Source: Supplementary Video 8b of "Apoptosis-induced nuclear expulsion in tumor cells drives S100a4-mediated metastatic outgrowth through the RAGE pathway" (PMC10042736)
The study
The authors treat cultured tumour cells with drugs that induce cell death, film them, and ask what happens to the chromatin of dying cells and whether the material they leave affects living tumour cells nearby.

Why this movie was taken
It is one of three movies testing BH3-mimetics, drugs that start canonical apoptosis by blocking pro-survival BCL-2 family proteins. The caption covers navitoclax (a), venetoclax (b) and S63845 (c); from the file order this is b, venetoclax, a BCL-2 inhibitor. The cells are 4T1 mouse mammary tumour cells, serum-starved; no Padi4 knockout is mentioned for this movie. Green is H2B-GFP, a histone tag marking chromatin; the grey image appears to be transmitted light. Single panel, 187 frames. The clock runs from 00:00 to 37:12; its units are not printed but are most likely hours:minutes, giving about 12 min per frame. Scale bar 50 µm.

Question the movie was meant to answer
What happens to the cells and their labelled chromatin over time under venetoclax, and does it differ between cells?

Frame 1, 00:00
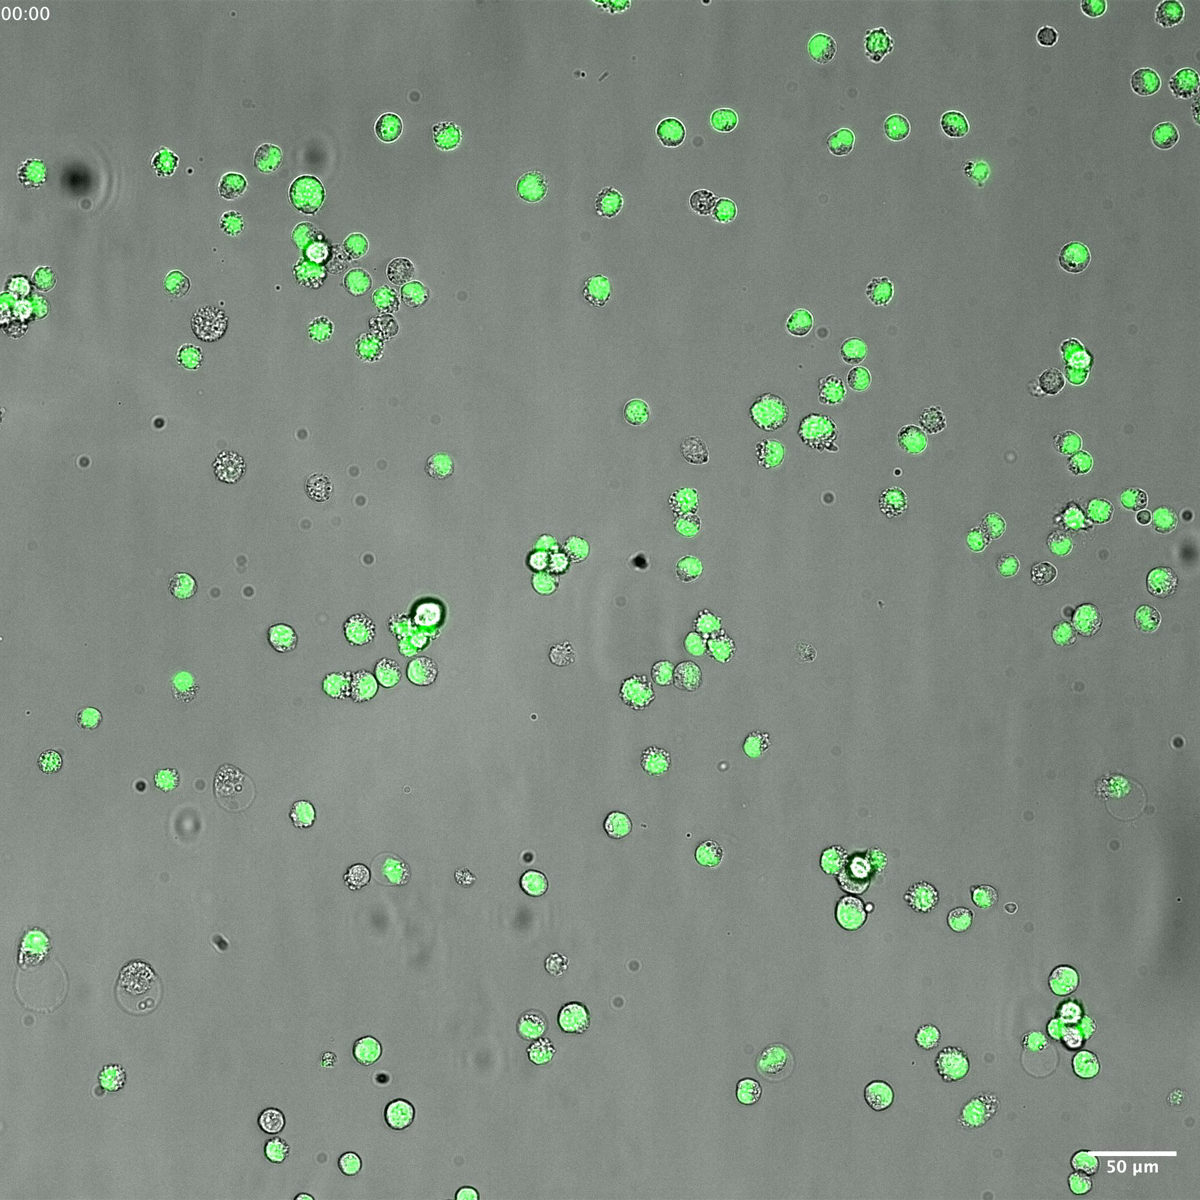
These 4T1 mammary tumour cells are mostly intact but rounded and unspread, each holding its chromatin, reported by H2B-GFP, in one compact nucleus. In a healthy cell, BCL-2 and its relatives BCL-XL and MCL-1 restrain BAX and BAK, so mitochondrial outer membranes stay sealed. Venetoclax occupies BCL-2's BH3-binding groove and frees pro-death BH3 proteins; if the relatives cannot compensate, cytochrome c escapes and caspases drive blebbing, chromatin condensation and nuclear fragmentation. Without phagocytes to clear them, such cells eventually lose membrane integrity. In other tumour cell cultures, apoptosis also triggers Padi4-dependent nuclear expulsion (PMC12317086). The movie asks whether chromatin here stays confined, fragments or is released, and whether every cell does the same.

The population already differs at time zero. Many cells have smooth outlines, while others carry knobbly surfaces, which could be early apoptotic blebs or simply the ruffled membrane of recently detached cells. A few have swollen a large, clear membrane balloon beside a granular body, suggesting that their membrane or osmotic control has failed. Several granular cells show no H2B-GFP; they may have lost it in dying or never expressed it. At least two cells, one left of centre and one near the top right, hold a smooth ball of H2B-GFP about 12 µm across outside a granular, unlabelled body, so chromatin was probably expelled before filming began. Because the interval since drug addition is not given, this early damage cannot be assigned to venetoclax rather than to starvation or handling.

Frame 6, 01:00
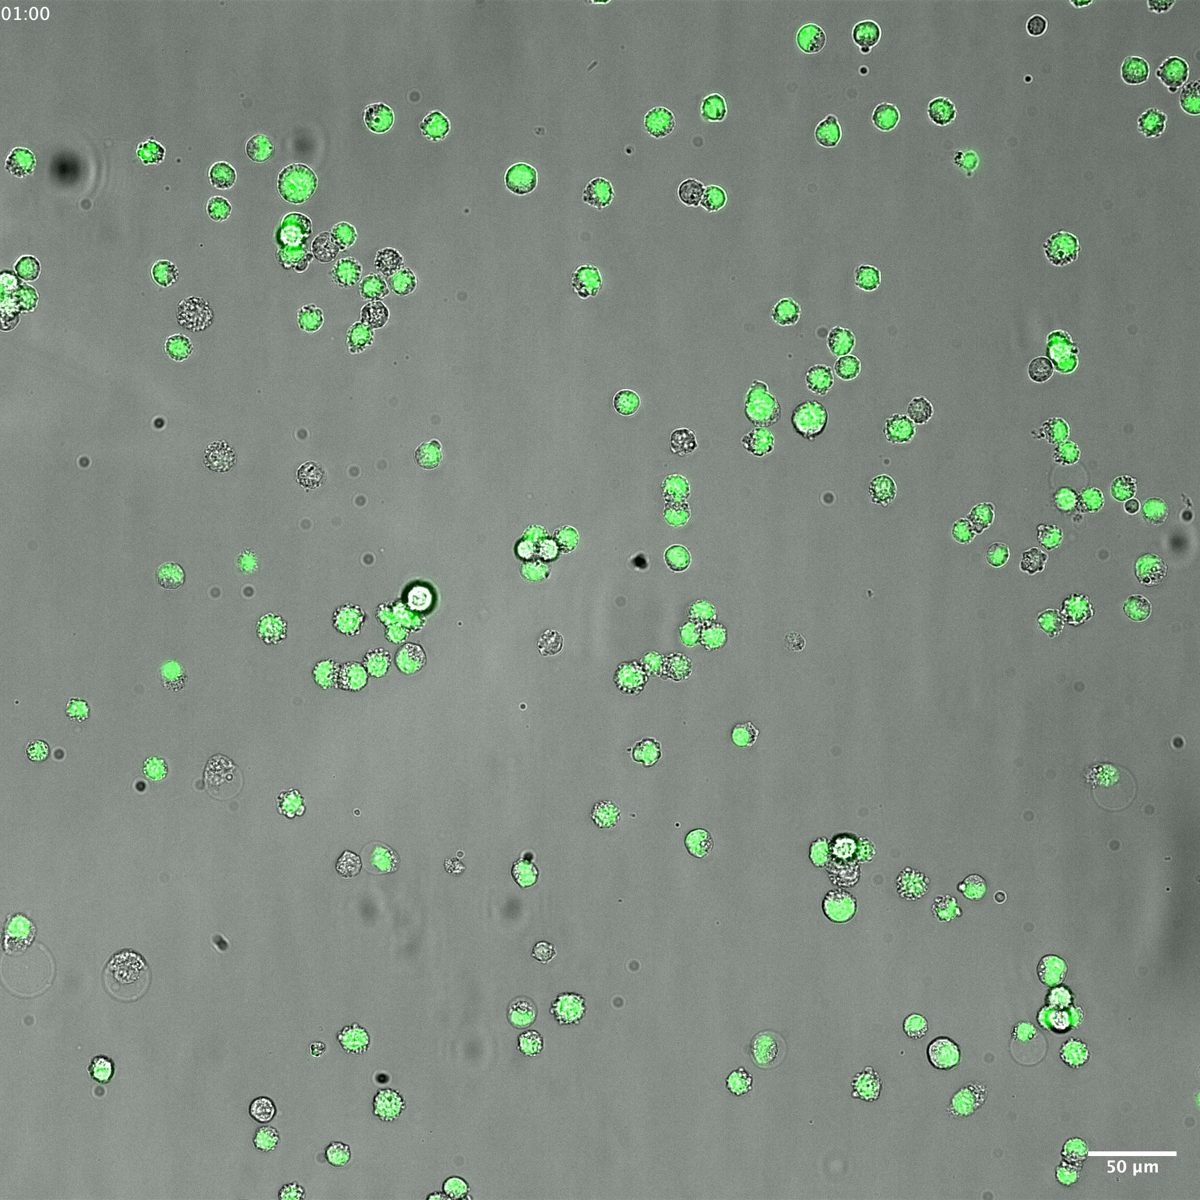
Surface blebbing has spread through the population by this time, while chromatin stays inside the cells. Many cells that were smooth, including several in the upper right, now carry small knobs around their whole margin. The change is seen as a single step: the same still image is held from 00:00 to 00:48 and the field has shifted by about 7 µm when live frames start at 01:00, so neither the speed of blebbing nor the true waiting time is known. Blebs form where actomyosin contraction pushes membrane off a weakened cortex. In apoptosis, caspase-3 drives this by cleaving and activating ROCK1, a plausible route here after BCL-2 inhibition. However, unattached living cells also bleb, and at least one large, knobbly cell has become smoother, so blebbing alone does not prove commitment to death.

One rough cell in the right-hand group has progressed further: a thin, clear balloon now bulges beside its compact H2B-GFP mass. Water has probably entered after its membrane or ion control failed and lifted membrane from the cell body. Older balloons persist without visibly bursting. H2B-GFP remains concentrated in most labelled cells, with no clear nuclear fragmentation, so surface changes are running ahead of visible chromatin breakdown.

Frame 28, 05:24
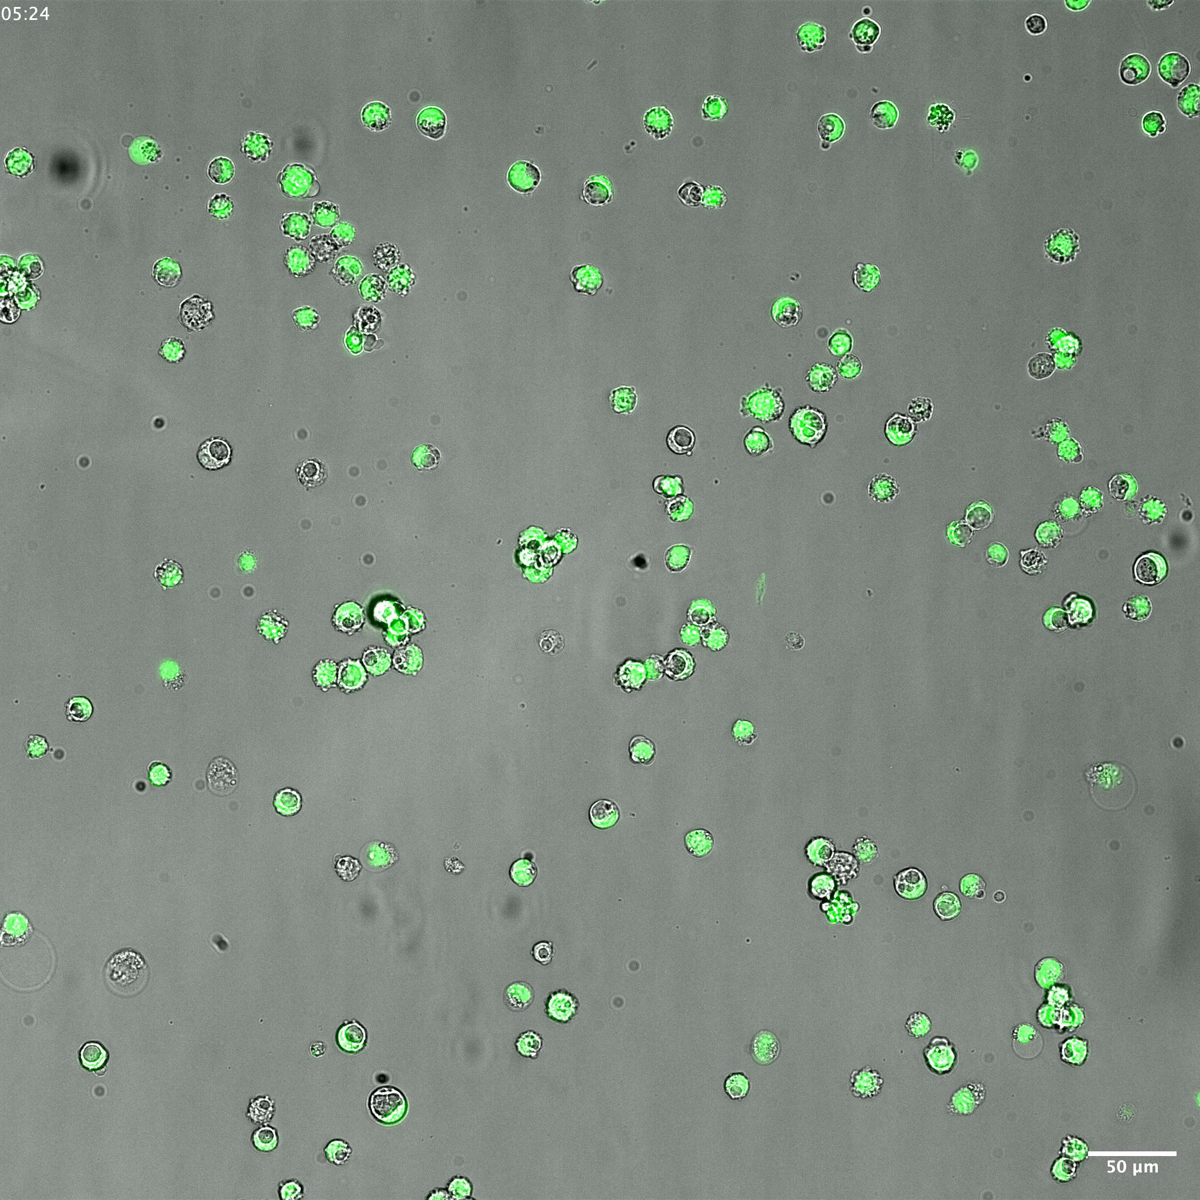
Vacuolation now becomes the main change. From about 02:36, many cells develop a large, clear, round compartment that appears to press H2B-GFP chromatin into a crescent against the cell edge. It also occurs in isolated cells, so engulfment of a neighbour cannot be the general explanation. The vacuoles are probably swollen endosomes, macropinosomes or ER, but H2B-GFP cannot distinguish these. The crescents may be mechanical displacement rather than apoptotic chromatin margination. Several vacuolated cells have lost their knobs, so their earlier blebbing was reversible.

A minority takes a more apoptosis-like course: a large cell in the lower-right group from 02:48, one near the upper-right corner from 03:00 and one near the top become multilobed, with H2B-GFP in several lobes, consistent with nuclear fragmentation. The corner cell draws most of its lobes back in by 05:24 and becomes compact. Some older balloons shrink or disappear, probably as their membranes leak or rupture. A thin H2B-GFP-channel strand has lain unmoving beside the central cells since 01:48; it could be settled chromatin or debris. Most chromatin remains cell-associated.

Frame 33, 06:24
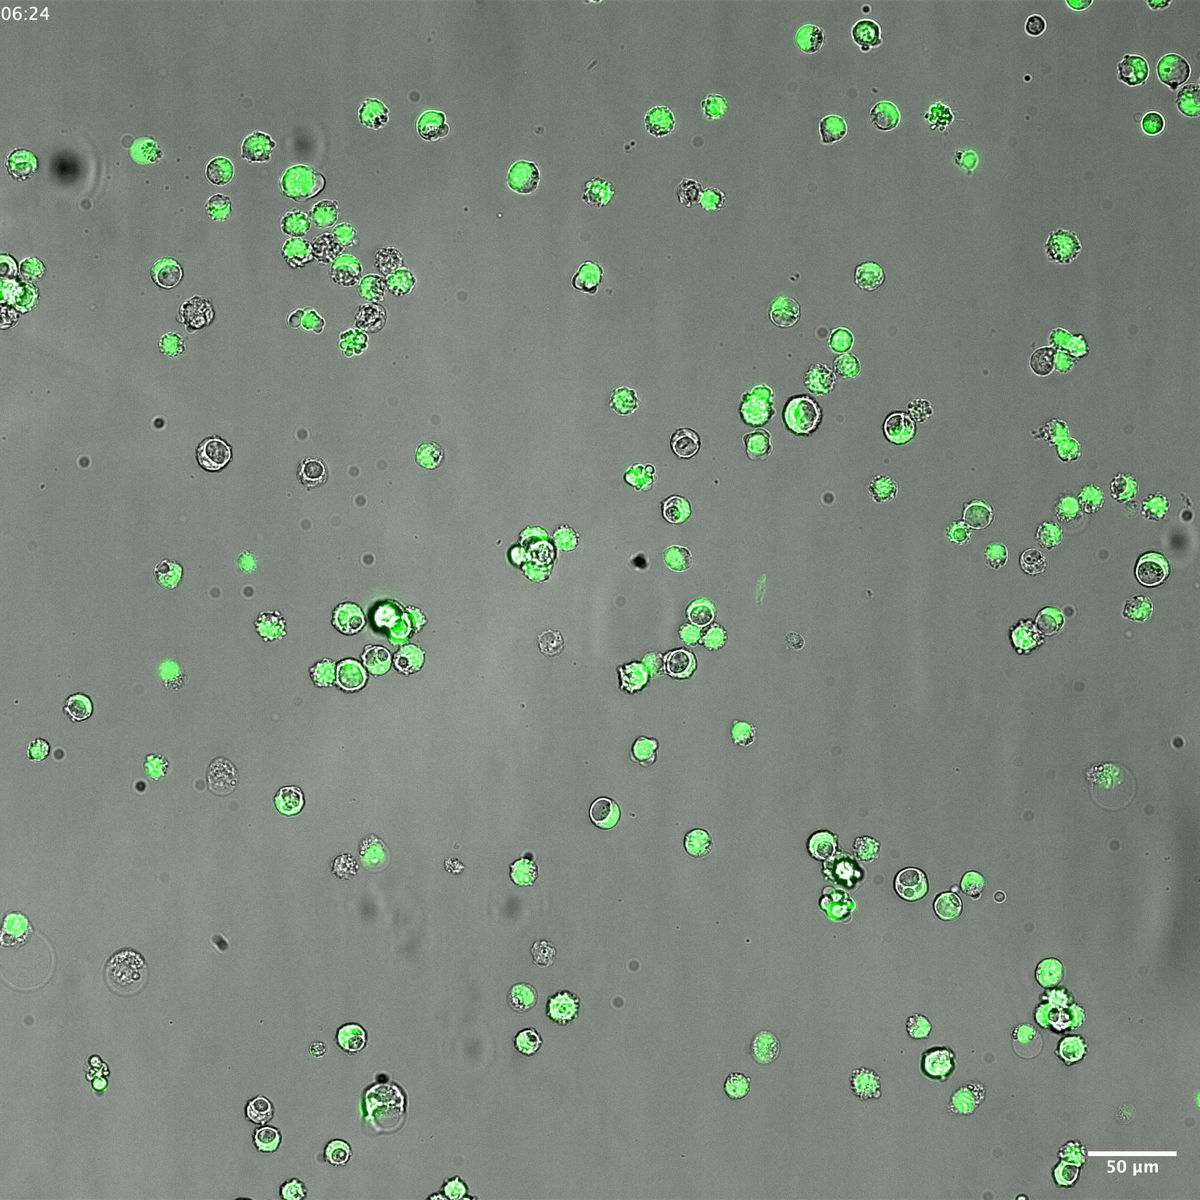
Vacuolation now looks like a shared, partly reversible state from which cells take different courses, rather than a separate fate from the apoptosis-like one as my last note implied. An isolated, smooth vacuolated cell breaks within about 12 minutes, near 06:00, into a cluster of small bodies, with H2B-GFP confined to a few. Such abrupt breakup fits caspase-driven contraction and apoptotic-body formation. A cell above the central cluster also blebs heavily and becomes multilobed, as does one beside the upper-left group, with H2B-GFP in several lobes.

The large vacuolated cell near the lower edge instead swells into a pale balloon, leaving its H2B-GFP patchy at the margin. Its plasma membrane has probably failed osmotically, but rupture or chromatin release is not clear.

Elsewhere vacuoles come and go: some cells lose theirs and turn knobbly, while others gain or enlarge one. Most chromatin therefore remains cell-associated, and death is markedly asynchronous, perhaps reflecting differing reliance on BCL-2 versus BCL-XL or MCL-1.

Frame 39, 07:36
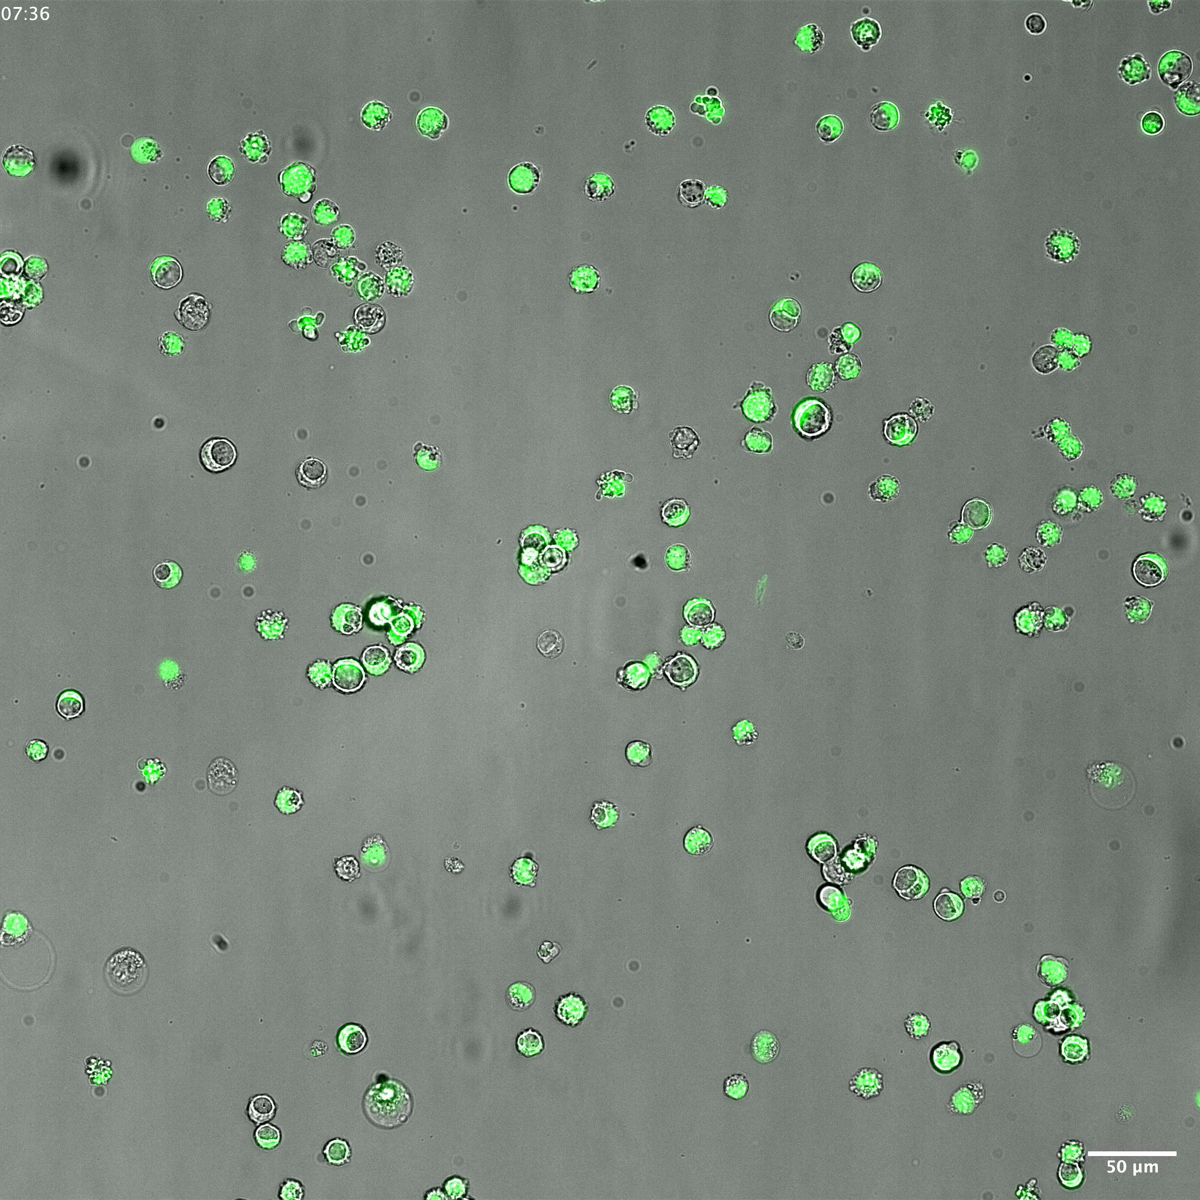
More cells enter apoptosis-like breakup, again one at a time and quickly. A smooth cell upper right of centre fragments at about 07:12, within one frame interval. It soon leaves a small, compact H2B-GFP sphere beside a granular cluster, so most of its chromatin appears to condense and stay with one fragment while other bodies carry little. The multilobed cell above the central cluster keeps budding but stays in one piece, and another near the top becomes lobed by 07:36. This sequence fits caspase-driven contraction, though caspase activity is not reported here.

Chromatin also starts to lose its confinement in the large cell of the lower-right group that had been multilobed since 02:48: at 07:24 its H2B-GFP lobes merge into one granular mass, which by 07:36 spreads toward a clear balloon beside it. Nuclear-envelope failure inside a still sharp-edged cell would fit. The ballooned cell near the lower edge becomes a pale, granular sphere with H2B-GFP mostly in one patch, consistent with osmotic failure without obvious chromatin spill.

Elsewhere, some vacuolated cells become knobbly and another gains a vacuole. A lobed cell above centre with one undivided nucleus also returns to a knobbly form, so contractile lobing without nuclear division can reverse.

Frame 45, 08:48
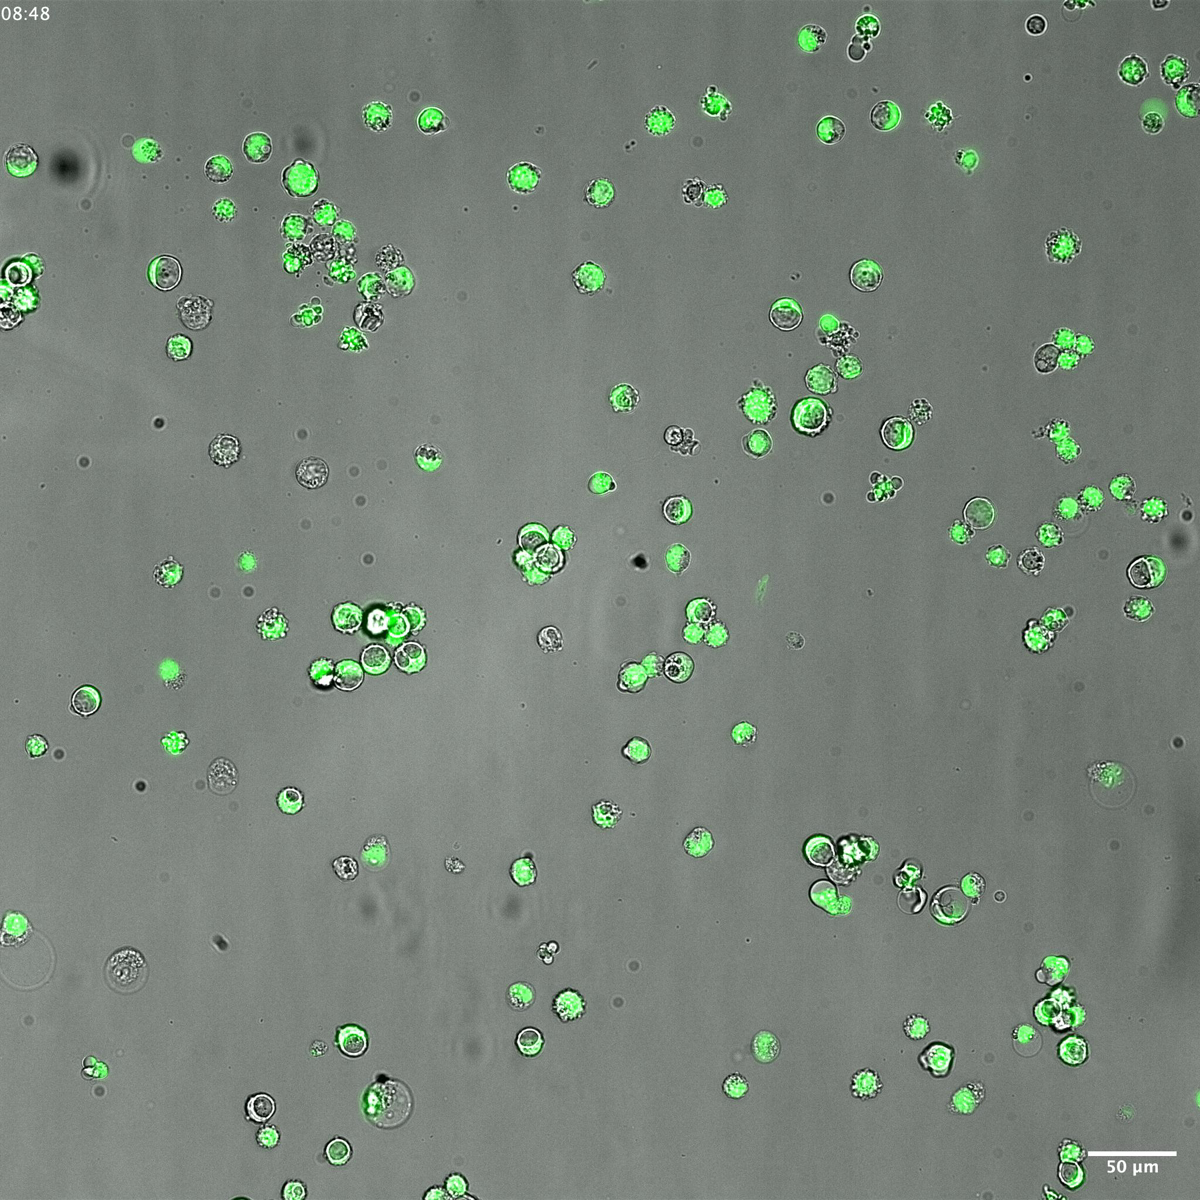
A cell now releases chromatin material abruptly. In the upper-right corner, a compact, bright cell that had been lobed at 03:00 and smooth since about 05:48 loses its refractile edge, and between 08:24 and 08:48 a round, diffuse H2B-GFP cloud appears outside the body, which is left granular and dim. Body and cloud together keep nearly the same total H2B-GFP, so the material has moved out of the cell body rather than been destroyed. Plasma and nuclear membranes have probably both failed, as in secondary necrosis or nuclear expulsion; the label cannot show whether DNA came too.

Apoptosis-like breakup continues. A knobbly cell right of the central group separates into small H2B-GFP-bearing bodies at about 08:36, while a vacuolated cell in the lower-right chain becomes lobed as its neighbour's vacuole enlarges, thinning chromatin to a rim. Near the centre, a cell without H2B-GFP also breaks into lobes from about 08:12. Such vigorous contraction needs ATP, so this cell probably never expressed the tag.

The budding cell above centre rounds into a smooth, compact body by 08:36. Because the corner cell rounded in the same way before it released chromatin, this need not be recovery. Several vacuolated cells elsewhere also return to a knobbly form.

